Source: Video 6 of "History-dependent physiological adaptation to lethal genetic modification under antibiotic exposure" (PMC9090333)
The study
The authors grow single Escherichia coli cells in a microfluidic "mother machine" and follow them for days, to test how cells respond to loss of a chloramphenicol resistance gene (cat) before or during exposure to the drug. Chloramphenicol (Cp) targets the 50S ribosomal subunit.

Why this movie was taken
It shows strain YK0138, a ribosome reporter strain whose cat gene was deleted beforehand in batch culture, for comparison with a strain that loses the gene while already in the drug. Cells sit in one narrow growth channel in flowing M9 minimal medium; 15 µg/mL Cp is added at t = 0 min (label "+ Cp"). Single merged view: phase contrast (grey), RplS-mCherry (50S subunit protein, red) and RpsB-mVenus (30S subunit protein, green); overlap looks yellow. The colours are given for the companion movie and assumed the same here. Fluorescence was imaged every 10 min; the printed clock runs from -180 to 4800 min. Scale bar 5 µm.

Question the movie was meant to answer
Do growth, division and the relative red and green signals of these cells change over time with the drug, and if so, how and when?

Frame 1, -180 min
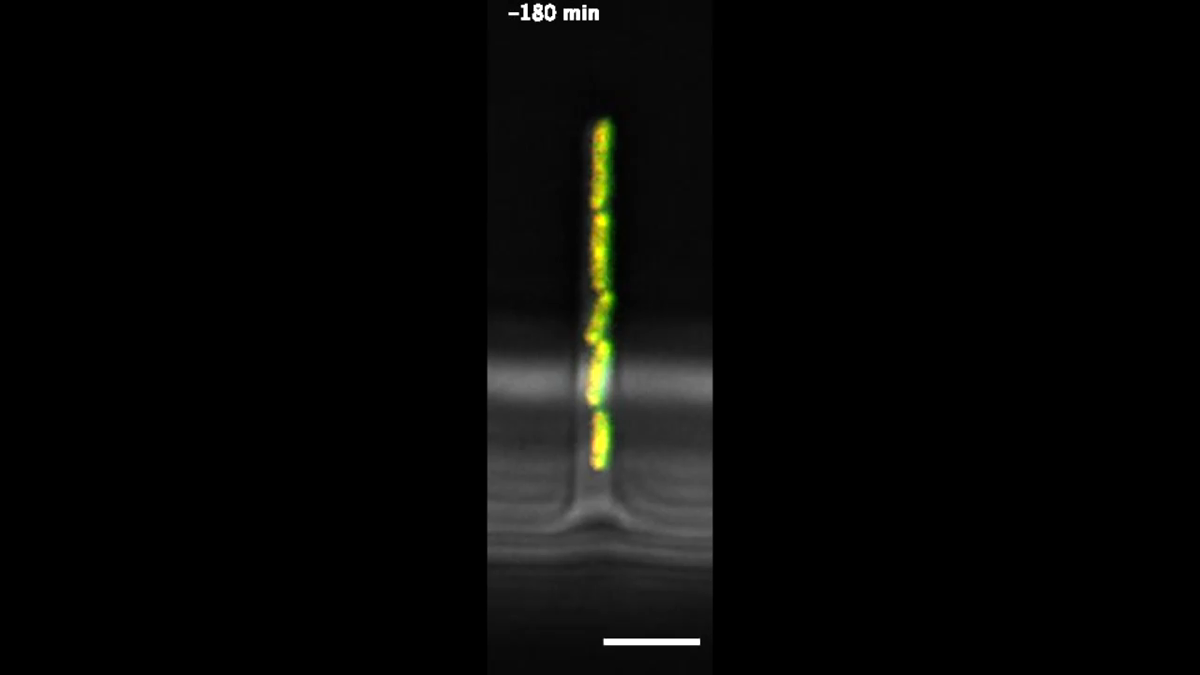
Five *E. coli* cells form a single file in the growth channel, descending from the mother cell at the closed end. As cells grow and divide, they push their daughters toward the open mouth, where flowing medium feeds the file and carries away escaping cells. Growth depends on ribosomes, each a 30S subunit that reads mRNA paired with a 50S subunit that forms peptide bonds. RpsB-mVenus and RplS-mCherry report the abundance of these two subunits, though not whether they are joined or translating.

Chloramphenicol binds the 50S peptidyl transferase centre and stalls elongation. The cat enzyme would inactivate the drug by acetylating it, but these cells lost the gene beforehand, so they probably carry little leftover enzyme. The experiment asks whether growth and subunit balance hold up without it.

The drug is still three hours away. The cells are regular rods from about 2.5 to 4.5 µm long, a roughly twofold range that fits cells at different points between birth and division, with clear gaps or constrictions between neighbours, although one frame cannot show growth rate. Both reporters are strong in every cell and largely overlap, suggesting no gross subunit imbalance; the mVenus-only rim along one side is probably channel misregistration. Patchy brightness, including near some poles, may reflect ribosomes excluded from the nucleoid.

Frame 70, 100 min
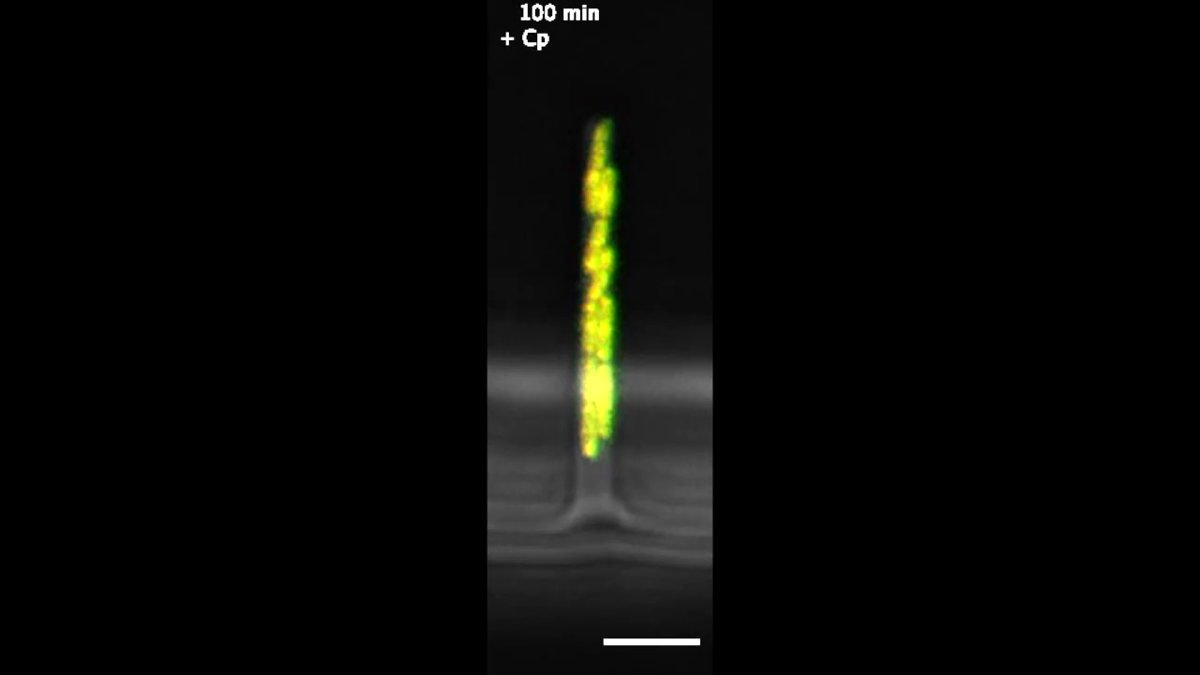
The cells grow and divide normally before the drug, and keep doing so through its first 100 min. The mother divides about every 45 min from the start up to drug addition, daughters separate and the oldest cells leave by the mouth, so the file turns over while staying roughly the same length. Around drug addition it holds about seven mostly shorter cells, up from five.

Chloramphenicol does not visibly slow them at first. The mother divides again at about 50 min, on schedule. At 60 min the cells are separate rods, mostly in single file; by 100 min they lie two abreast along much of the channel. Their total area rises by about 40% in those 40 min, no faster than the file grew before the drug (about 50% in 50 min), so continued growth with few losses from the mouth is enough to explain the crowding. Cells already holding enough protein and working ribosomes probably carry on while the drug enters and takes hold.

Both subunit reporters remain strong and overlapping, and their ratio at 100 min still lies within the pre-drug range. The modest brightening of both from 60 to 100 min could come from crowded, overlapping cells, so it does not show ribosome accumulation.

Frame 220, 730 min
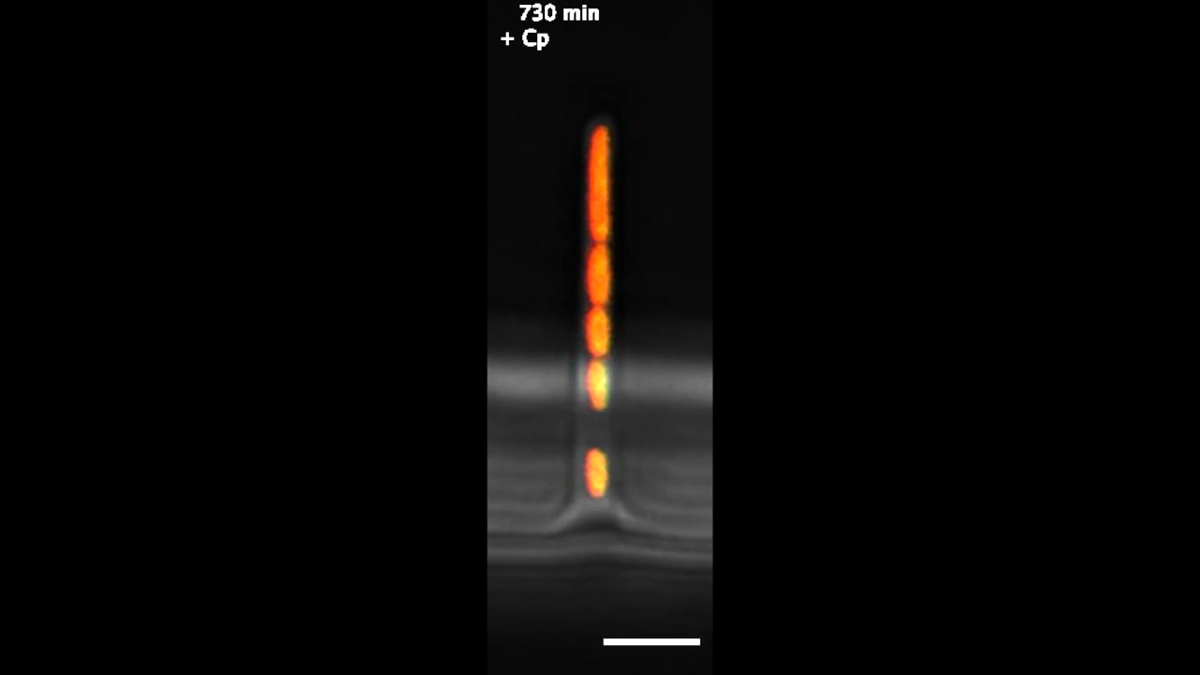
Growth winds down over several hours under chloramphenicol while the cells' subunit balance shifts toward RplS-mCherry. The file keeps lengthening between losses from the mouth: its area grows by about 19% from 190 to 240 min, 14% from 250 to 320 min and 6% from 330 to 390 min, then almost not at all. It stays partly two abreast until about 390 min, then thins abruptly as cells leave. The six cells at 420 min are still six at 520 min, with no visible division; one is then lost from the mouth. The mother lengthens only from about 5.9 to 6.1 µm between 440 and 730 min, so cells are now leaving without being replaced.

The reporter shift starts at about 130–150 min, while the cells are still growing, passes equal brightness near 155 min and is mostly complete by 420 min. Both signals take part: mCherry brightens first, nearing the display ceiling by about 240 min, and mVenus then fades by nearly half. Between losses, total mVenus hardly rises while total mCherry keeps pace with cell area up to about 320 min. The cells therefore seem to stop gaining 30S reporter while still gaining 50S reporter, and growth dilutes what mVenus remains. In other work chloramphenicol raises ribosomal proteins at unequal rates [PMC11505724]. Slow mCherry maturation could explain part of the early rise, and bleaching part of the mVenus loss. Intact outlines and retained fluorescence give no sign of lysis and fit arrest.

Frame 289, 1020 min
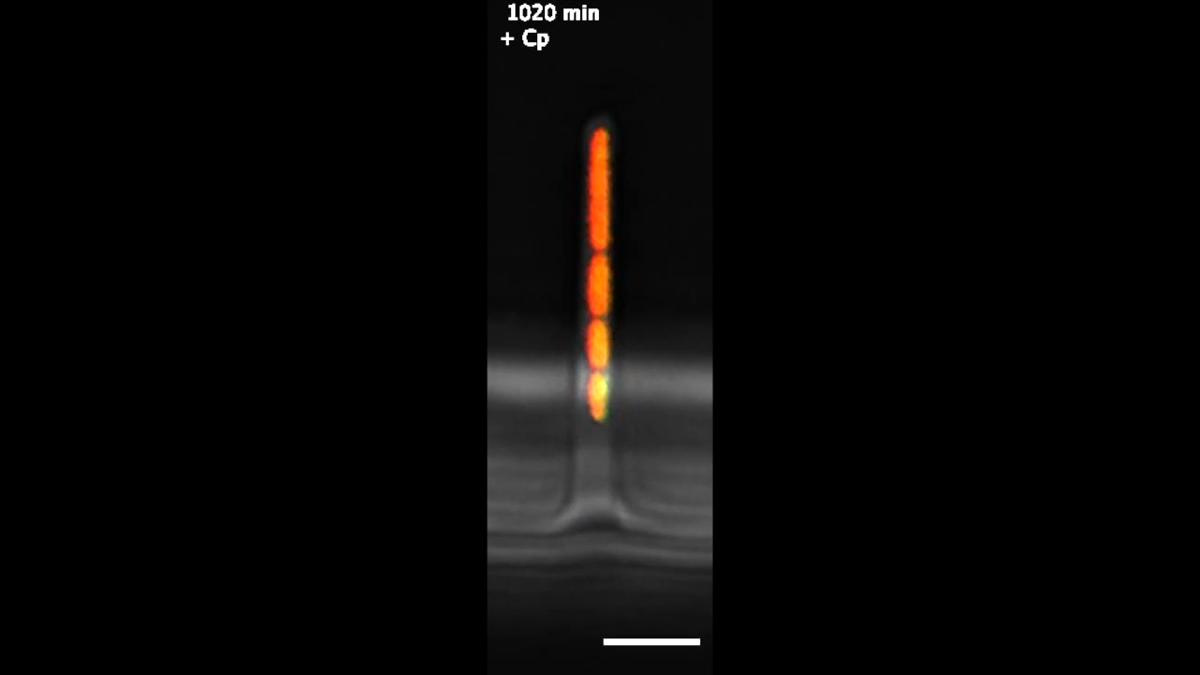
The cells remain in near-complete growth arrest after 17 h of chloramphenicol, with only a trickle of elongation. The four cells nearest the closed end stay the same four throughout, with no new constriction or division. The mother lengthens from about 6.0 to 6.3 µm in almost five hours, steadily and by several times the frame-to-frame flicker, and the whole stack by about 3%. This trickle corresponds to a doubling time of days, probably from residual translation on ribosomes the drug leaves unbound, though slight swelling could look similar.

The mother is longer than most pre-drug cells yet does not constrict, probably because stalled synthesis limits the proteins needed to build a septum. The separate fifth cell drifts to the mouth by 780 min, sits there at constant size, and is gone by 950 min, so it was lost to flow rather than pushed out by growth.

The balance remains shifted toward RplS-mCherry, perhaps slightly more in the mother. The cells nearer the mouth look less shifted, but the brighter phase background there contributes. Retained fluorescence and intact outlines still favour stasis over lysis, though they cannot prove viability.

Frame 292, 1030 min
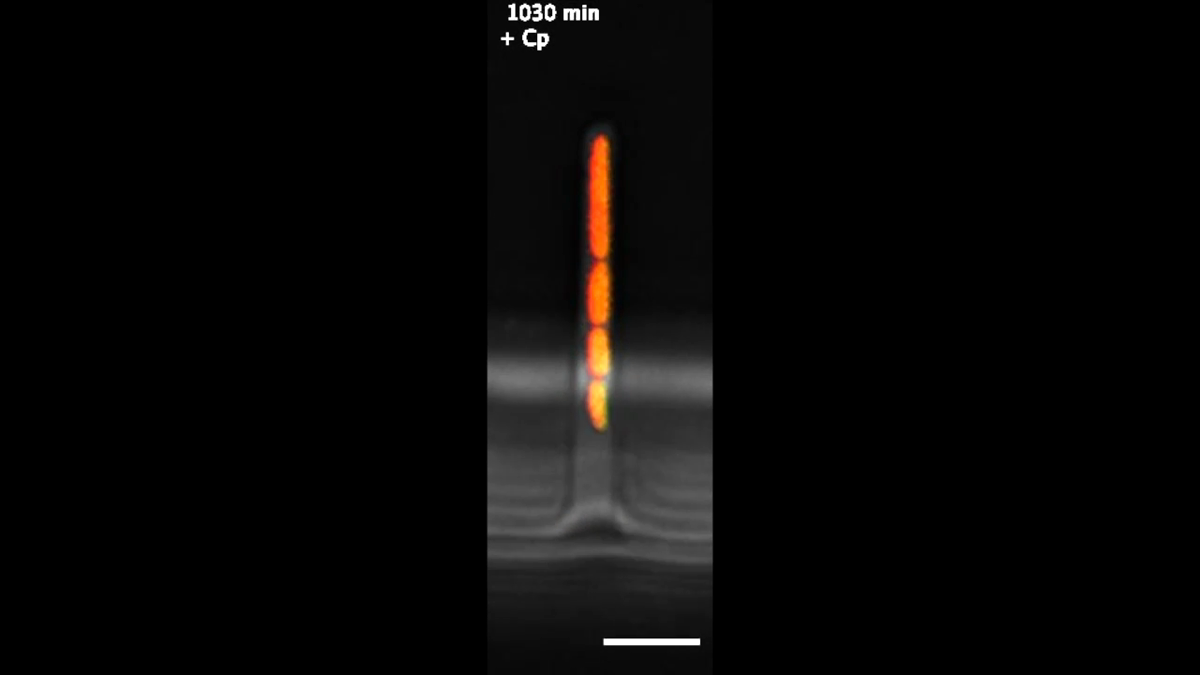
The four cells stay in chloramphenicol arrest, and ten minutes adds no measurable growth. The mother remains about 6.3 µm long, the stack keeps its length within measurement error, and no cell constricts, divides or leaves. The whole file moves toward the mouth, but the closed end of the channel moves with it, so this is field drift rather than cells pushing outward. At the near-zero growth rate inferred earlier, no visible elongation is expected over so short a time.

The subunit balance remains shifted toward RplS-mCherry, most clearly in the mother. The brightest patch in the outermost cell fades as that cell shifts relative to the bright phase-contrast band, while the next cell's outer end brightens as it enters the band. Ribosomes would not redistribute between separate cells, so this strengthens the earlier reading that the patch is optical. The outermost cell leans slightly, probably because it has free space beyond it.

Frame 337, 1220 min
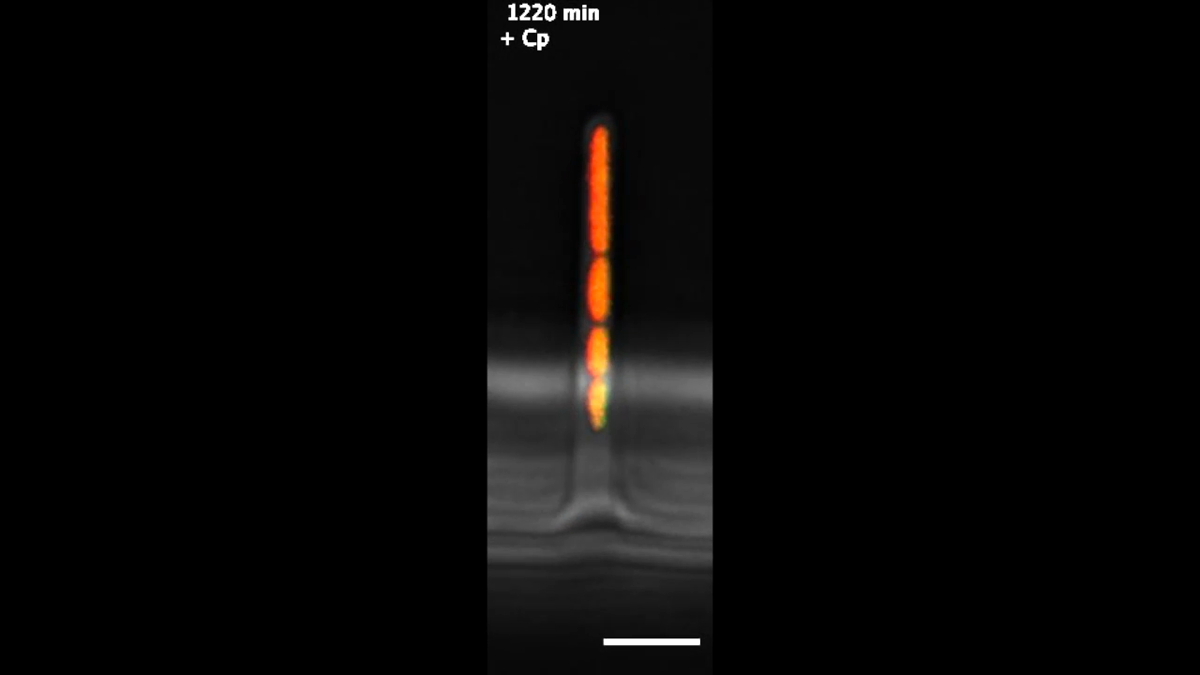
The four cells stay arrested after about 20 h in chloramphenicol, with no division, new constriction or loss to the flow. Very slow elongation probably continues: the file lengthens by about 2–3% in just over three hours, building gradually rather than flickering, and its outer end creeps toward the mouth once field drift is allowed for. The mother accounts for some of this, reaching about 6.5 µm, but a slightly wider gap between the second and third cells also contributes. This modestly supports the earlier suspicion of residual growth, with a doubling time of roughly three days or longer. Such growth would imply that a little translation still feeds envelope synthesis, though slight swelling could look similar.

The RplS-mCherry-weighted balance persists without a clear further shift, so the cells show no sign of restoring their subunit balance. Smooth outlines and retained reporters still argue against lysis, but do not show whether the cells could recover.

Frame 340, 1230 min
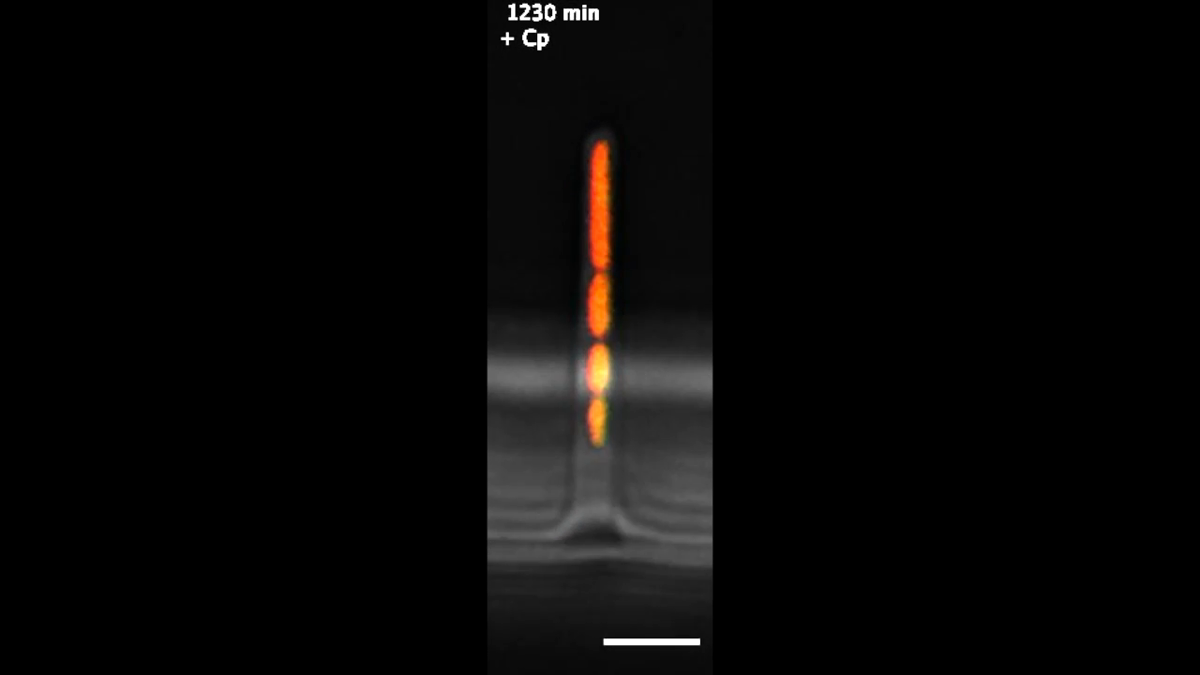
The four cells remain in chloramphenicol arrest, and ten minutes brings no measurable growth. The mother stays at about 6.5 µm, the stack keeps its length within about 1%, and no cell constricts, divides or leaves. The file and the closed end of the channel move together toward the mouth by a similar distance, so the cells are not pushing outward. This interval is too short to test the suspected residual growth, which would add well under 1% even if real.

The outermost cell loses its bright patch as it leaves the phase-bright band, while the third cell brightens on entering it. Out of the band, the outermost cell looks more RplS-mCherry-weighted than before, which supports the view that background light made the outer cells appear less shifted. It still looks less shifted than the mother, so a real difference in subunit balance between cells remains possible, although some background persists there too.

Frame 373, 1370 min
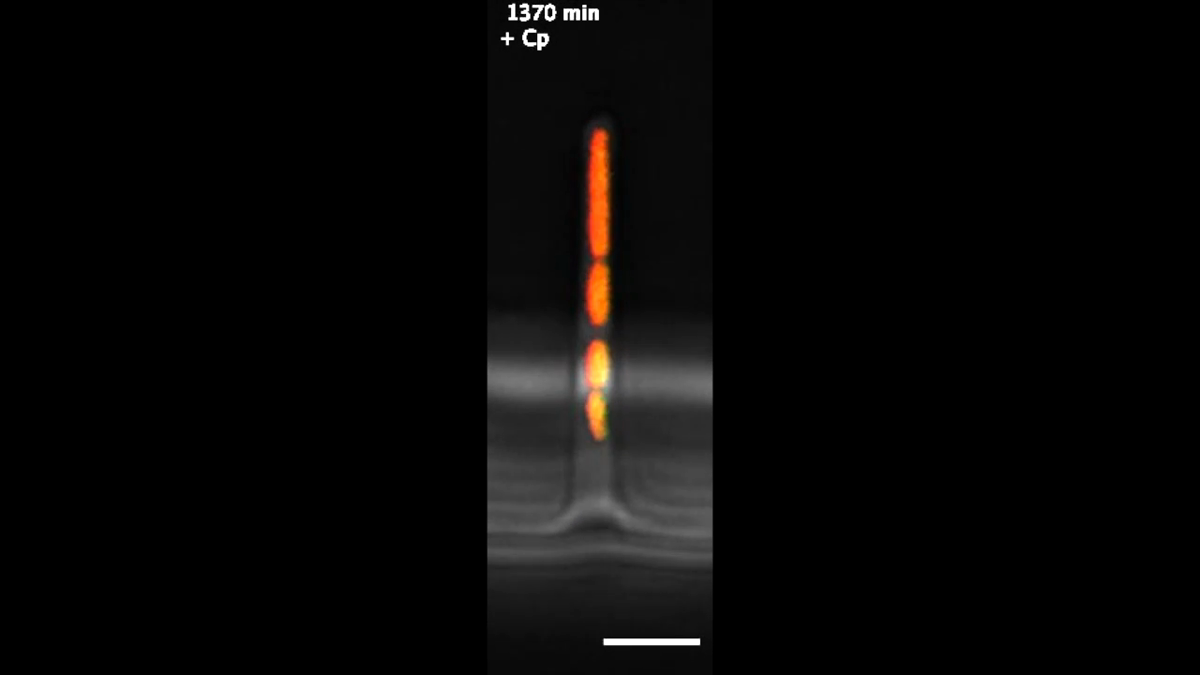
The four cells remain arrested after almost 23 h in chloramphenicol, and the only clear change is that the file comes apart. The gap between the second and third cells widens steadily, from about 0.3 to 0.6 µm, while the outer two cells slide toward the mouth as a touching pair. The mother stays near 6.6 µm and the other three keep their lengths within measurement error; none constricts or divides.

The file is about 2% longer, but the gap accounts for essentially all of this. The outer pair is probably drifting passively, through diffusion or weak fluid motion near the mouth, because growing neighbours would push the pair outward while staying packed against it. This weakens the earlier use of file length as evidence for residual growth, leaving only the mother's small gain.

The RplS-mCherry-weighted balance persists without a clear shift. The third cell still looks brighter within the phase-bright band, and intact outlines still give no sign of lysis.

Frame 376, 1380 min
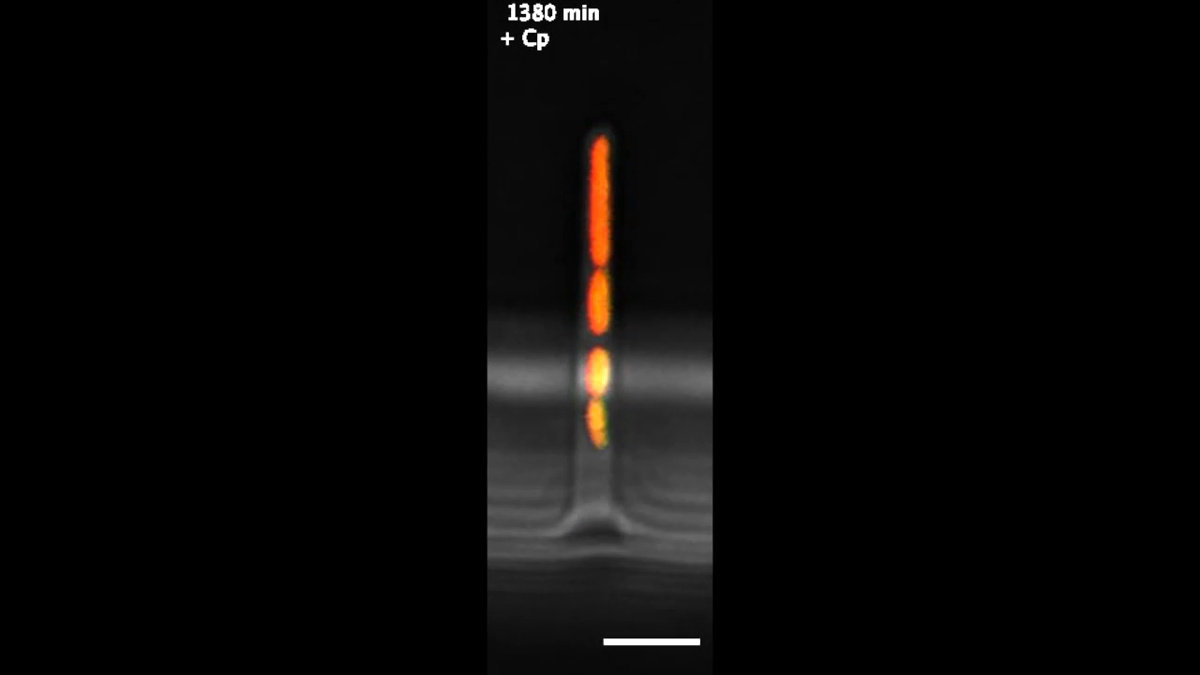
The four cells remain in chloramphenicol arrest at 23 h, with no measurable growth, division or loss over these ten minutes. The mother stays near 6.6 µm, and the others keep their lengths within measurement error, with no clear new constriction. All four cells and the closed end of the channel shift together toward the mouth by about 0.4 µm, so this is field drift rather than growth pushing the file outward.

The gap between the second and third cells holds at about 0.6–0.7 µm, and the outer pair stays in contact. At its earlier average rate, the gap would widen by only about 0.02 µm in this time, so the pause cannot show whether passive separation has stopped.

The RplS-mCherry-weighted balance persists. The third cell brightens over more of its length as drift centres it in the phase-bright band, again favouring an optical cause over a change in its ribosomes.

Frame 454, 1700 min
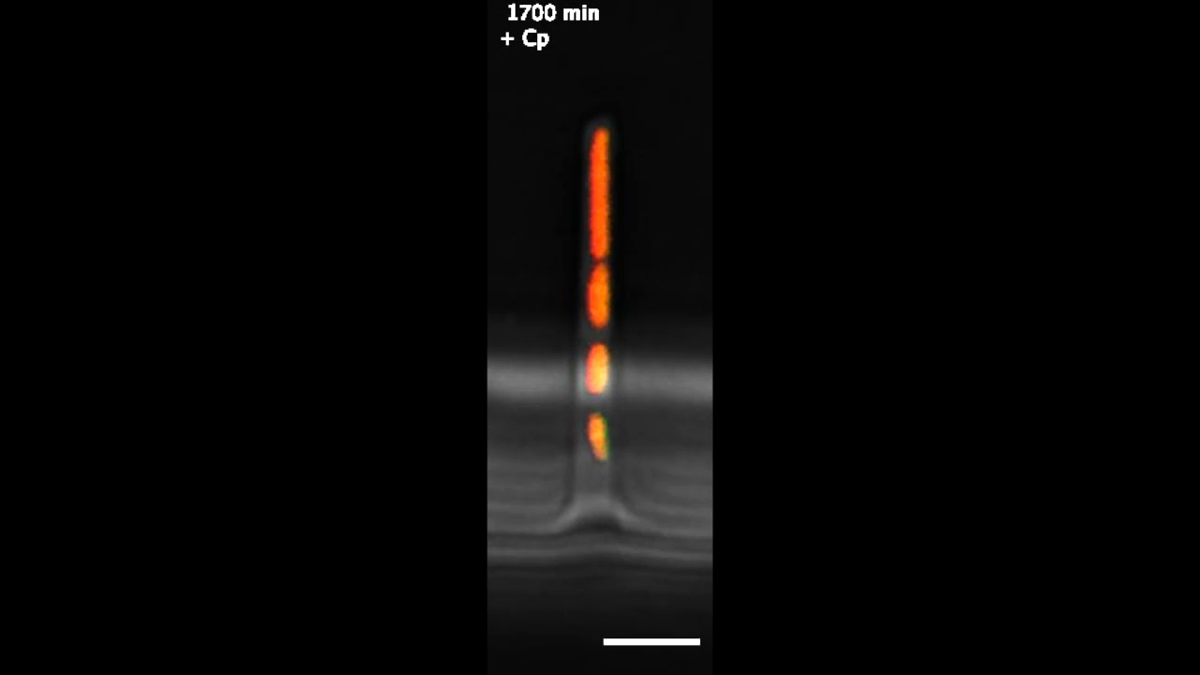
The four cells remain in chloramphenicol arrest past 28 h, and the suspected residual growth has faded almost to nothing. A three-day doubling time would have lengthened the mother by about 5% over these five hours, but she gains only about 1–2%, roughly 0.1 µm, and no cell constricts or divides. The slowing fits residual translation running down, or slight swelling reaching its limit.

The outermost cell separates from the third between about 1430 and 1540 min, then holds roughly 1 µm away, while the gap between the second and third widens only slightly. This move-then-stop pattern fits passive displacement; the outer cell probably lodged against the wall, where it sits tilted. It also corrects the picture of the outer two as a stable pair.

The third cell looks less bright and slightly more RplS-mCherry-weighted, even at similar alignment with the phase-bright band. A further real shift is possible, and mVenus also dims slightly in the mother, outside that band, so mVenus bleaching or slow loss of 30S protein probably contributes. Intact outlines still show no lysis.

